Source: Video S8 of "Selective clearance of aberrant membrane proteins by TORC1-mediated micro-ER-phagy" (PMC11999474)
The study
The authors ask how budding yeast handle misfolded or excess ER membrane proteins during normal growth and under nutritional, ER or heat stress, using mutants and live imaging.

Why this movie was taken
It belongs to a set comparing strains before and after rapamycin, which mimics nutritional stress. If it is S8, the cells are doa10Δ vps27Δ, imaged 30 min after adding 200 nM rapamycin. They lack the ubiquitin ligase Doa10, so the misfolded ER membrane protein Deg1-Vma12-GFP (green) accumulates, and they lack the ESCRT subunit Vps27. FM4-64 (magenta) stains the membrane of the vacuole, the yeast lysosome. It is a 3D reconstruction from two-laser confocal stacks (0.5 µm sections), shown alternately with and without green at three time points: 0, 5 and 10 s. Much of the playback may therefore be changes of display or view, not elapsed time. Scale bar 2 µm.

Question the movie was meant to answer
How do the vacuolar membrane and the GFP-labelled protein behave, relative to each other, over these seconds in this strain?

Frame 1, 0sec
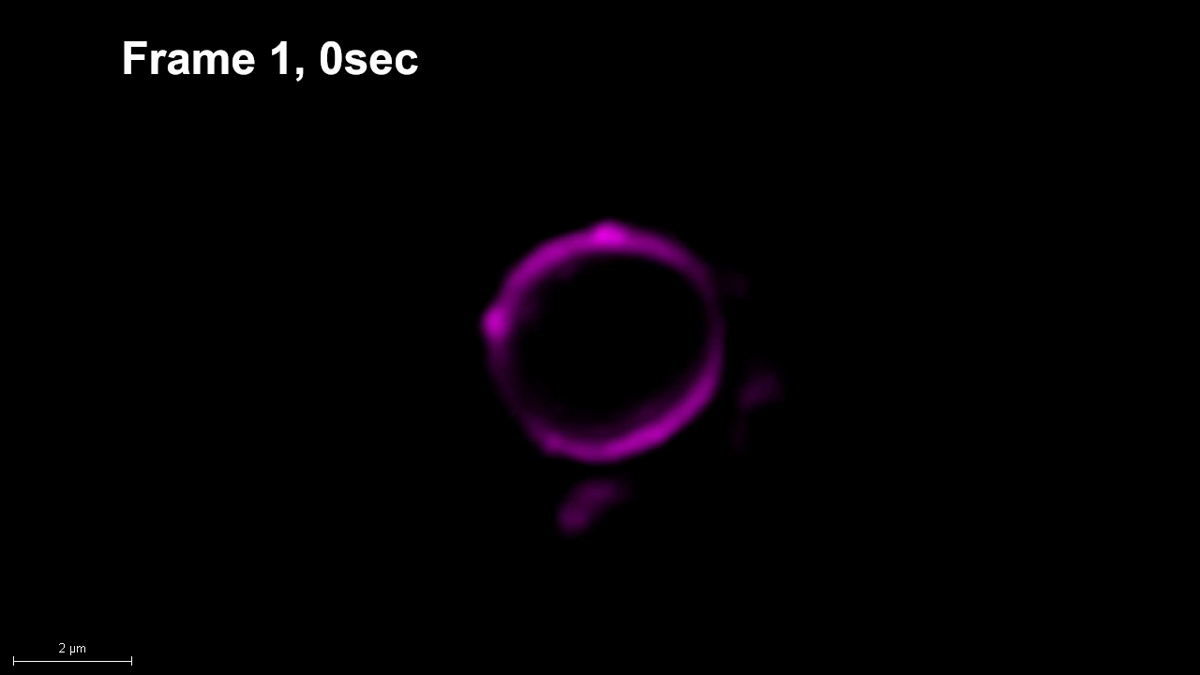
The vacuole of this budding yeast cell is its lysosome, an acidic, hydrolase-filled organelle that breaks down whatever is delivered across or along its membrane. Misfolded ER membrane proteins normally go mainly to the proteasome after ubiquitination by ligases such as Doa10. If this is the doa10Δ vps27Δ strain, that exit is blocked for Deg1-Vma12-GFP, so the protein accumulates in the ER. Rapamycin inhibits TORC1 and, in other work, promotes autophagy, including microautophagy, in which the vacuolar membrane itself folds inward around cargo, often with ESCRT help. The experiment therefore asks whether the membrane can still engage the labelled ER when the ESCRT-0 subunit Vps27 is missing.

At time zero the cell has one large, nearly spherical vacuole about 4 µm across. FM4-64 outlines a continuous membrane around an unstained lumen, with no clear invagination or internal vesicle. Two bright spots sit on the rim, with a weaker one elsewhere; they could be attached endosomes, probably the class E compartments known from vps27Δ cells, or local membrane folds. Fainter bodies just outside are perhaps endosomes or small vacuolar lobes. GFP is not displayed here, so the ER protein's position relative to these spots is still unknown.

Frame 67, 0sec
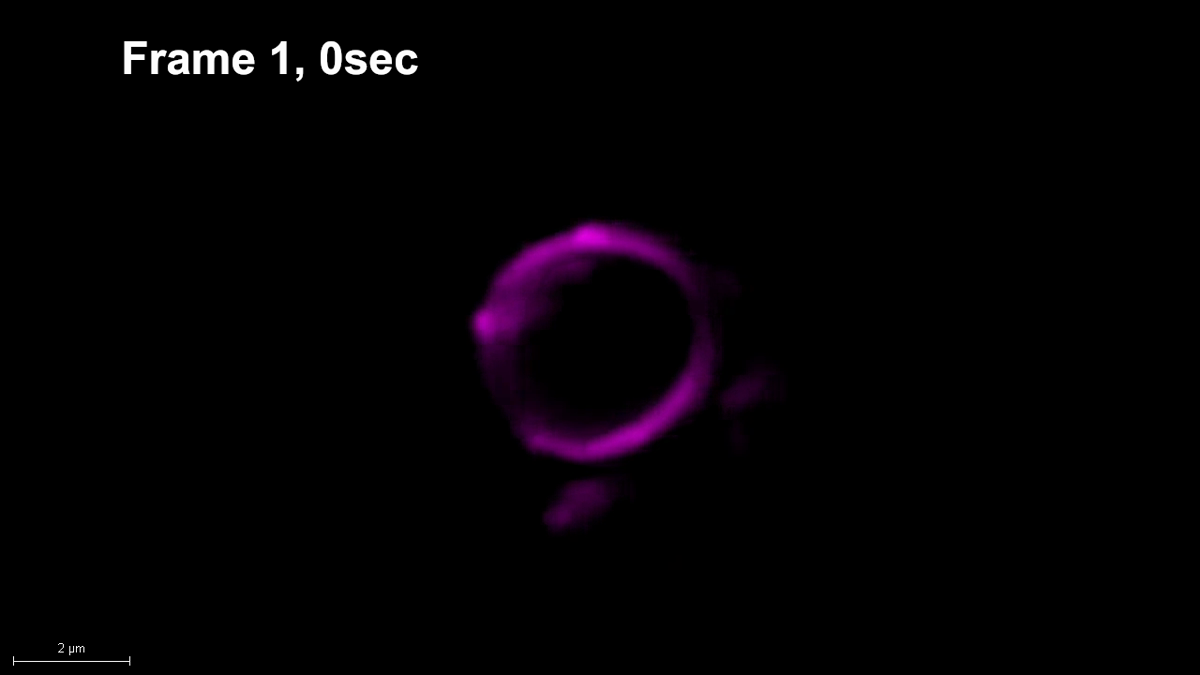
The vacuole itself has not changed: the clock still reads 0 s, and the reconstruction is being turned, so the altered outline is the same membrane seen obliquely. The turn adds depth. The two FM4-64-rich spots stay on the rim, which supports real attachment to the vacuole or local thickening of its membrane rather than chance overlap. The nearby bodies remain separated by a gap, so they look more like separate endosomes or small vacuoles than lobes, although a thin connection could be missed.

Between the two spots, a faint FM4-64-stained sheet now extends inward from the rim. It is probably the vacuole's curved side wall coming into view, but a shallow inward fold cannot be excluded. The rest of the lumen stays unstained, with no detached internal vesicle. My earlier statement that there was no clear invagination should therefore be held open for this patch. Without the GFP display, nothing yet shows whether ER protein lies there.

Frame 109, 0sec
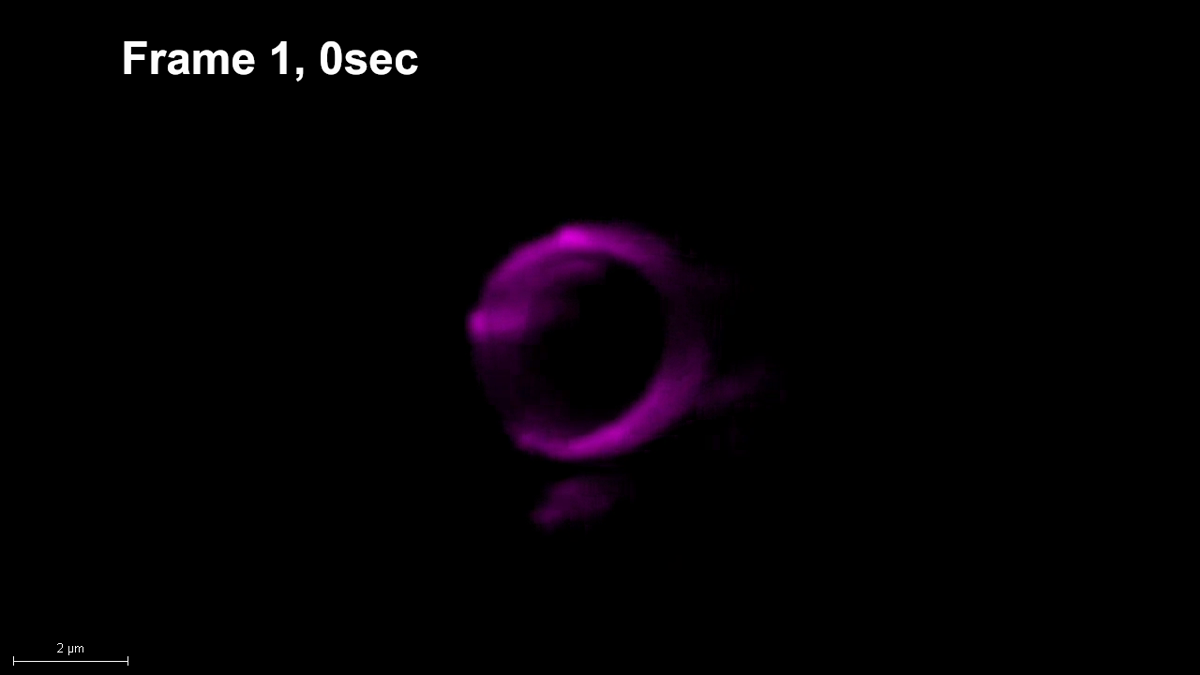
The vacuole has still not moved in time: the clock reads 0 s and the same membrane is being turned further. The FM4-64-stained wall now looks broader on the opposite side of the vacuole too, widening smoothly as the view tilts. That favours reading the inward sheet mostly as curved side wall rather than a fold forming. The sheet stays stronger than the rest, however, with a band running inward from one rim spot and a separate arc beneath the other. These could be ridges, an attached endosome seen along its depth, or a shallow invagination; blur along the depth axis could also stretch a compact spot into such a band.

One neighbouring body now meets the rim in projection, so its gap no longer argues for separation, while the other remains clearly apart. The lumen still shows no detached vesicle, but the ring looks open, so the reconstruction probably omits the vacuole's caps and could miss folds there. GFP remains hidden.

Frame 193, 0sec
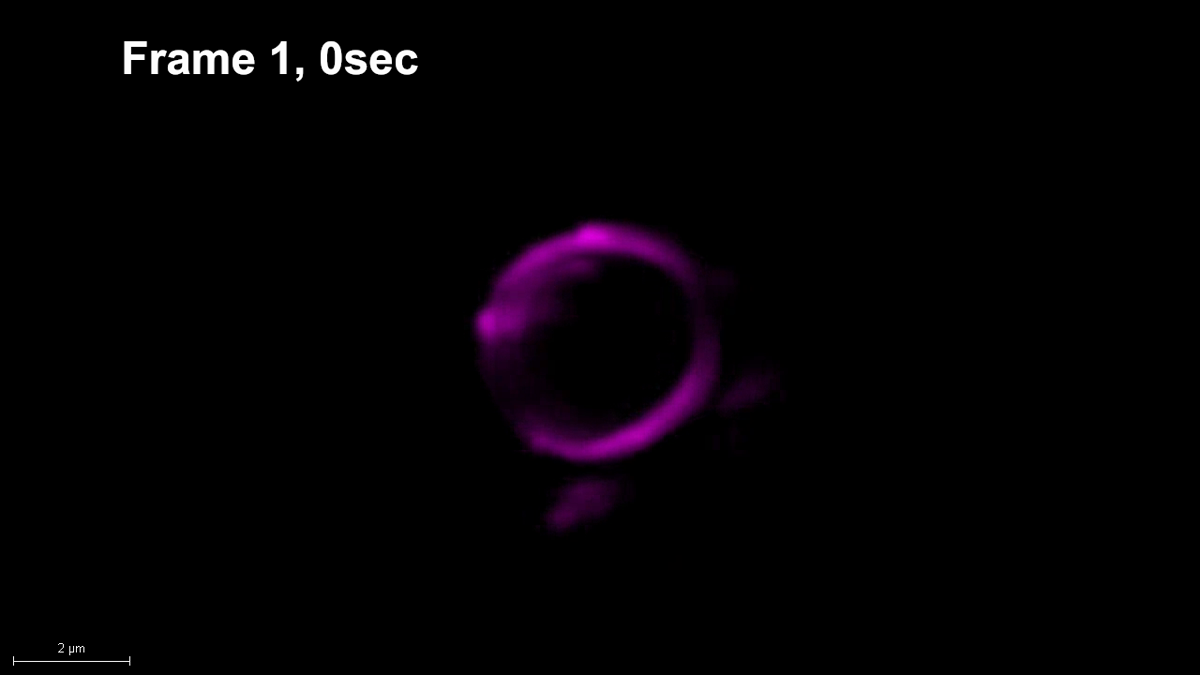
The vacuole is still at 0 s, and the view is now swinging back, so nothing here is membrane remodelling. The turn does test the earlier readings. The FM4-64-stained wall on the side away from the rim spots thins back to a narrow line as the tilt decreases, as expected for a smooth vacuolar wall seen closer to edge-on. The band running inward from one rim spot shortens with it, which suggests that most of its length lies along the depth axis, as a ridge, an attached endosome or axial blur, rather than reaching into the lumen as a tube. A weaker arc remains beneath the other spot, so a shallow fold there is still possible.

The neighbouring body that seemed to meet the rim is separated by a gap again. Its contact was therefore probably overlap in projection, and it again looks more like a separate endosome or small vacuole. Whether ER protein lies at any of these sites remains unknown without the GFP.

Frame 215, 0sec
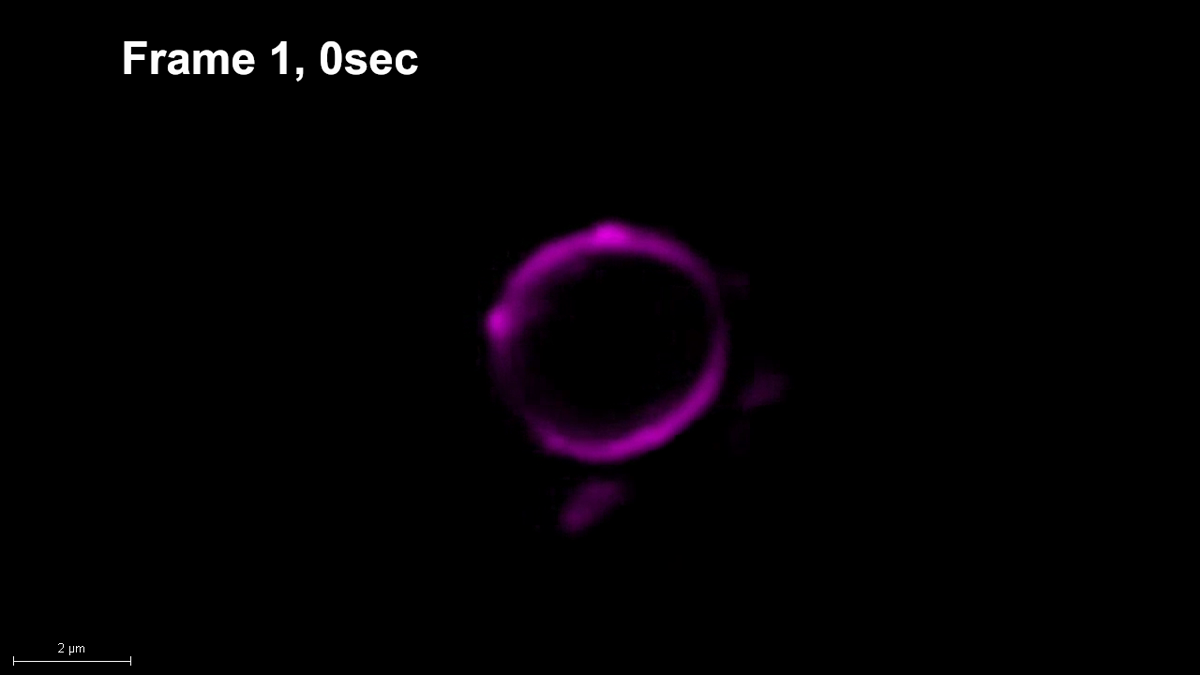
The vacuole is still held at 0 s, and as the view returns almost face-on its membrane closes into a thin ring around an unstained lumen. The arc beneath one rim spot, which I had left open as a possible shallow fold, slides outward and merges almost completely with the rim as the tilt falls. That is how curved side wall, or a ridge along it, should behave; an invagination reaching well into the lumen should have stayed inside the ring. Only a faint haze remains inside the wall near the other spot, so a very shallow indentation there cannot be excluded.

Both FM4-64-rich spots stay compact and on the membrane, so they are probably attached endosomes or local membrane thickenings. The two clearest neighbouring bodies remain separated by gaps. This gives a largely smooth starting shape against which to judge the 5 and 10 s time points; the ER protein is still not displayed.

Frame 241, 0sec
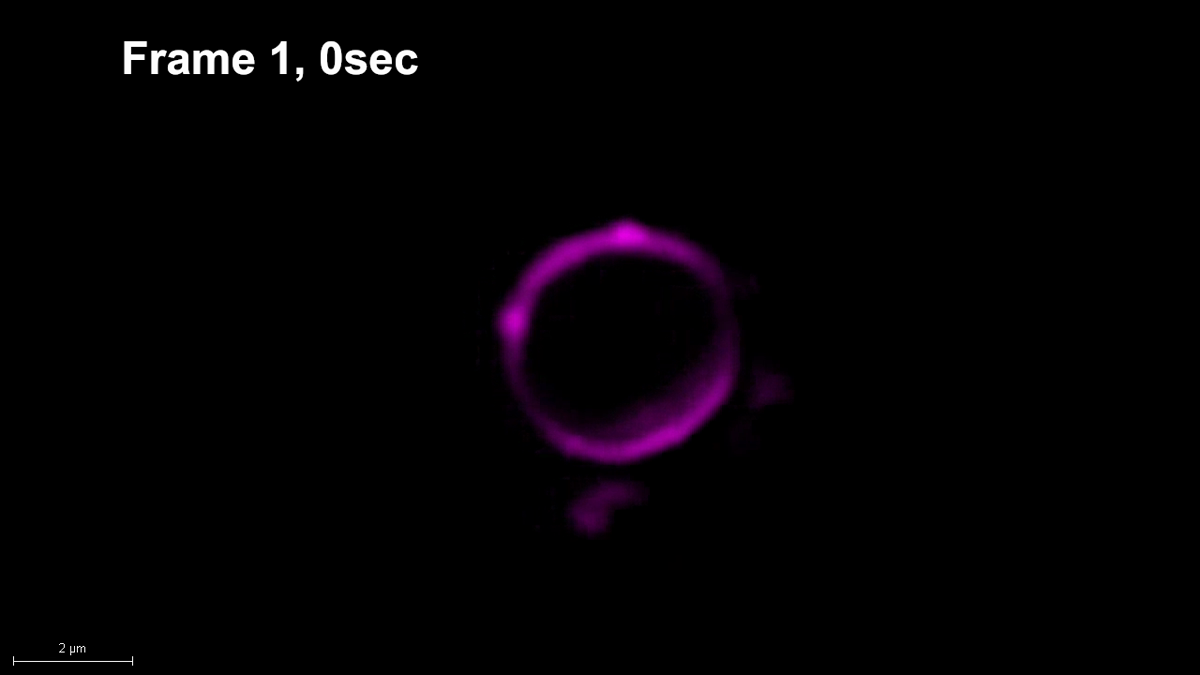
The vacuole is still at 0 s. The view has passed face-on and now tilts the other way, a useful test of the one doubt left about its starting shape. The faint FM4-64 haze inside the wall near one rim spot has disappeared, while a similar haze has spread gradually inside the opposite wall. A real indentation would be expected to stay in its own patch of membrane. Haze that switches sides with the tilt is best explained by the curved side wall, so the possible shallow indentation near that spot now looks unlikely.

Both FM4-64-rich spots stay on the membrane from this side too, strengthening the case for attached endosomes or local thickenings. The nearest separate body now appears bent, with two lobes, so it may be a curved endosomal compartment or two touching endosomes; a gap still separates it from the vacuole. The lumen contains no visible vesicle, and the ER protein remains hidden.

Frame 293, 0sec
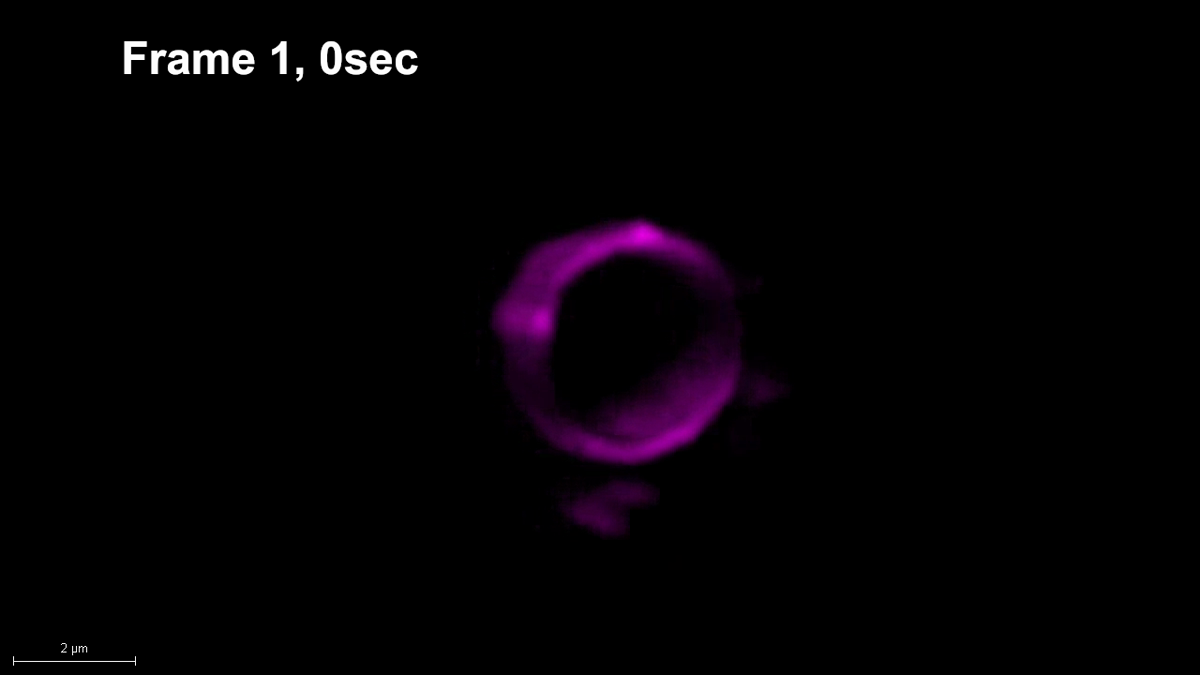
The vacuole is still at 0 s and is being tilted further, which separates parts of its membrane lying at different depths. One FM4-64-rich rim spot now stretches into a band, with a dim end bulging slightly outside the vacuole's outline and a brighter end at the inner edge of the tilted wall. I called both spots compact, but this one is extended in depth. It could be an attached endosome or a membrane ridge, lengthened in part by axial blur. The band widens together with the wall around it and does not clearly enter the lumen, so it gives little support for an invagination. The other spot stays compact.

The wall now broadens on both sides, so the earlier haze did not simply switch sides; curved side wall remains the simplest explanation. The two-lobed body stays separate from the vacuole, and the lumen shows no vesicle. The ER protein is still not displayed.

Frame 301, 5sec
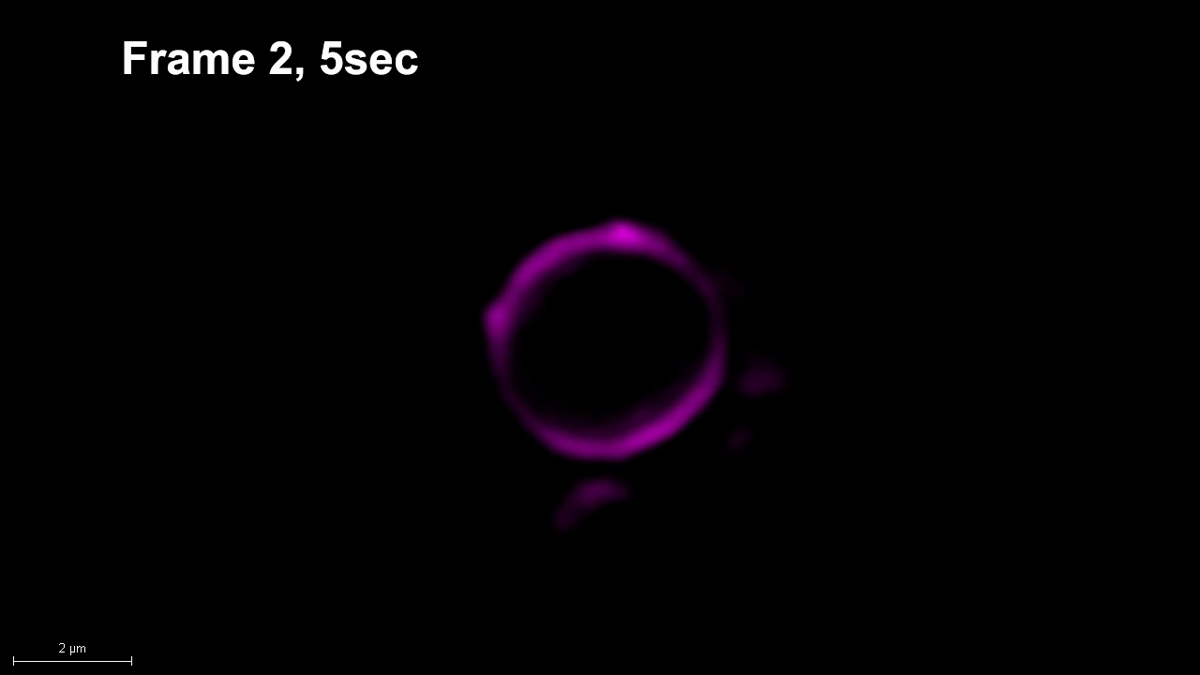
The vacuole has now lived through a real 5 s step and its overall shape has held: the membrane is still a nearly round ring about 4 µm across, with an unstained lumen and no visible inward fold or internal vesicle. The thinner wall comes from the return to a nearly face-on view, not from remodelling.

The FM4-64-rich sites on and around it, however, have changed, and this view matches the one that opened the 0 s volume. The spot that extended in depth has lost about a quarter of its peak brightness while the wall beside it dimmed only slightly. The compact spot has shifted about 0.3 µm along the rim, away from the first, and the small weaker bump elsewhere on the rim is gone. Docked endosomes that move or exchange membrane would do this within seconds; a fixed ridge would not be expected to, although a shift of the cell in depth could contribute.

The curved neighbouring body has also thinned and its outer lobe has dimmed, as a motile endosome could. It is still separate from the vacuole. With GFP hidden, contact with ER protein remains untested.

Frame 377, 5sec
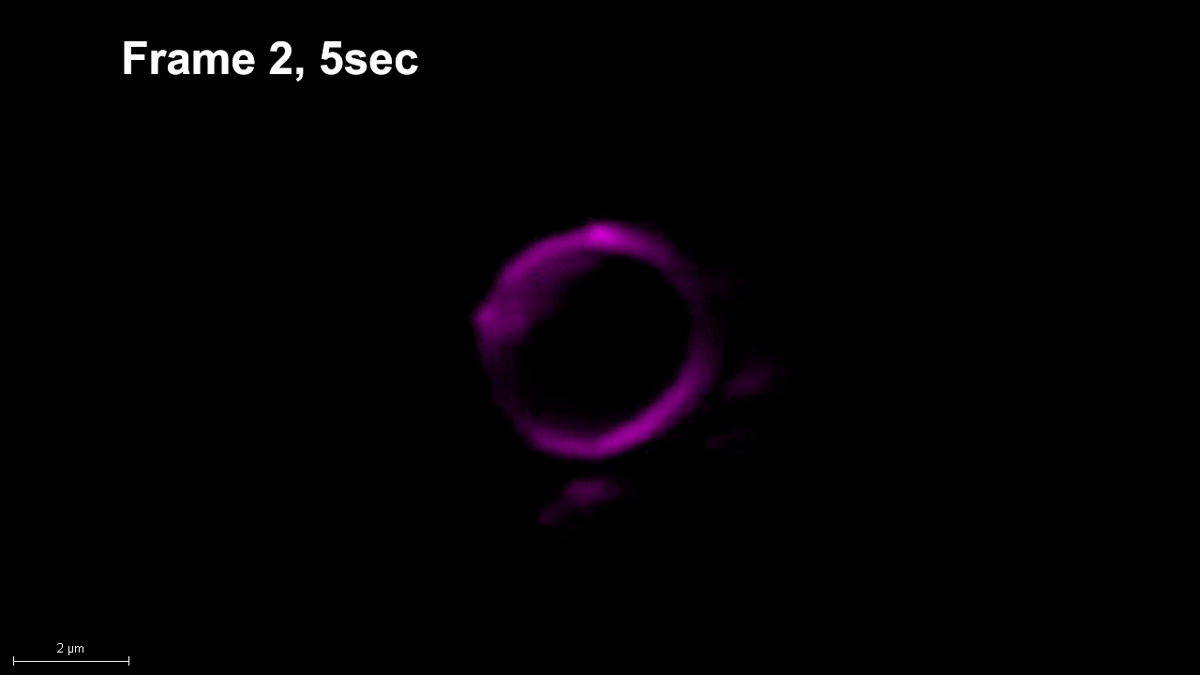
The vacuole is not remodelling here: the clock stays at 5 s and the reconstruction is turning again. The turn does allow a comparison with the first time point. As the tilt grows, a FM4-64-stained sheet widens smoothly inward from the wall between the two rim spots, in the same patch where a sheet appeared on tilting at 0 s. Its return suggests a lasting feature of the vacuole, most simply curved side wall, rather than a fold that formed or closed within 5 s.

The opposite wall broadens too but stays fainter, so the patch between the spots may carry extra membrane, such as an attached endosome or ridge, although polarised excitation or axial blur could add to the difference. A shallow, stable indentation is not fully excluded, but the lumen still shows no vesicle. The neighbouring bodies stay separate, and the curved one remains continuous. GFP is still hidden, so ER contact at this patch is untested.

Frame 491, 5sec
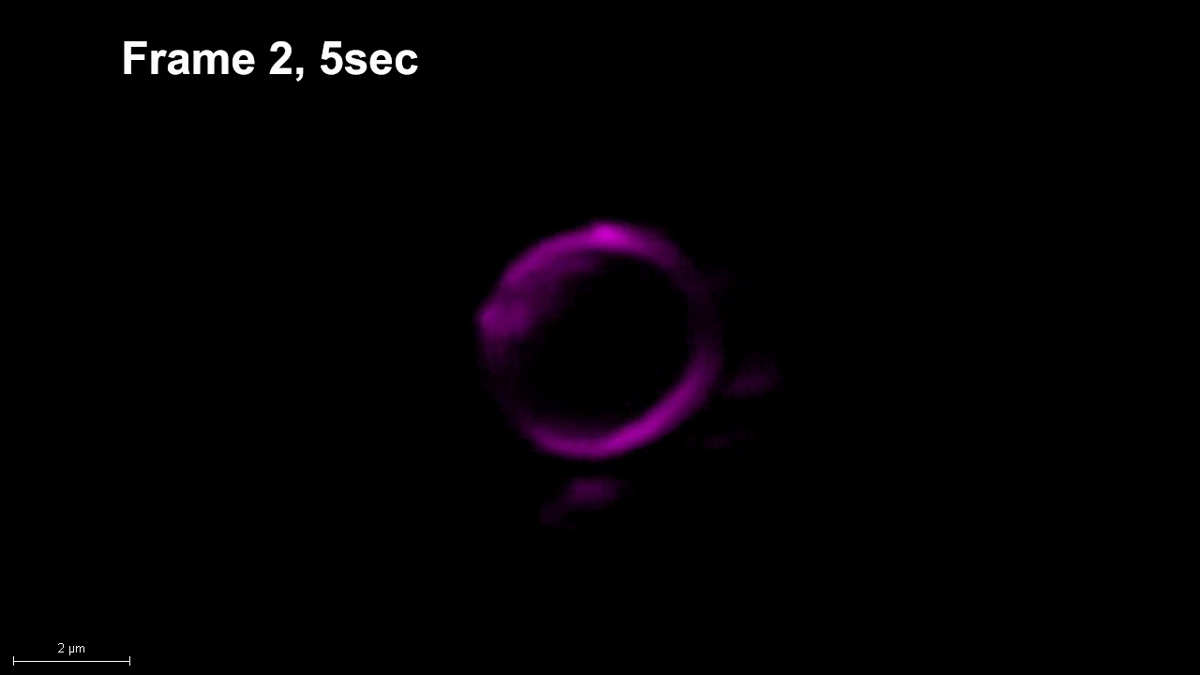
The vacuole is still at 5 s: its membrane is tilted further and then brought back to nearly the previous view, so no remodelling is shown within this interval. At the steepest tilt, the FM4-64-stained patch between the rim spots again shows a band running inward from one spot and an arc beneath the other, and both shorten as the tilt falls. Their return suggests that the underlying wall has kept its form, with nothing budding inward or pinching off.

The band is not identical, though. At the same tilt at 0 s it started from a sharp, bright focus at the rim; now it is diffuse and almost even along its length. The dense focus has therefore faded or spread since 0 s, which suits an endosome or membrane cluster better than a permanent ridge.

The opposite wall also becomes broad and fairly bright at full tilt, so my earlier suggestion that the patch carries extra membrane because that wall stayed fainter is weakened. The neighbouring body beside this wall approaches or overlaps it in projection, then is separated by a gap again, as at 0 s, so it is probably a separate endosome or small vacuole. The ER protein remains hidden.

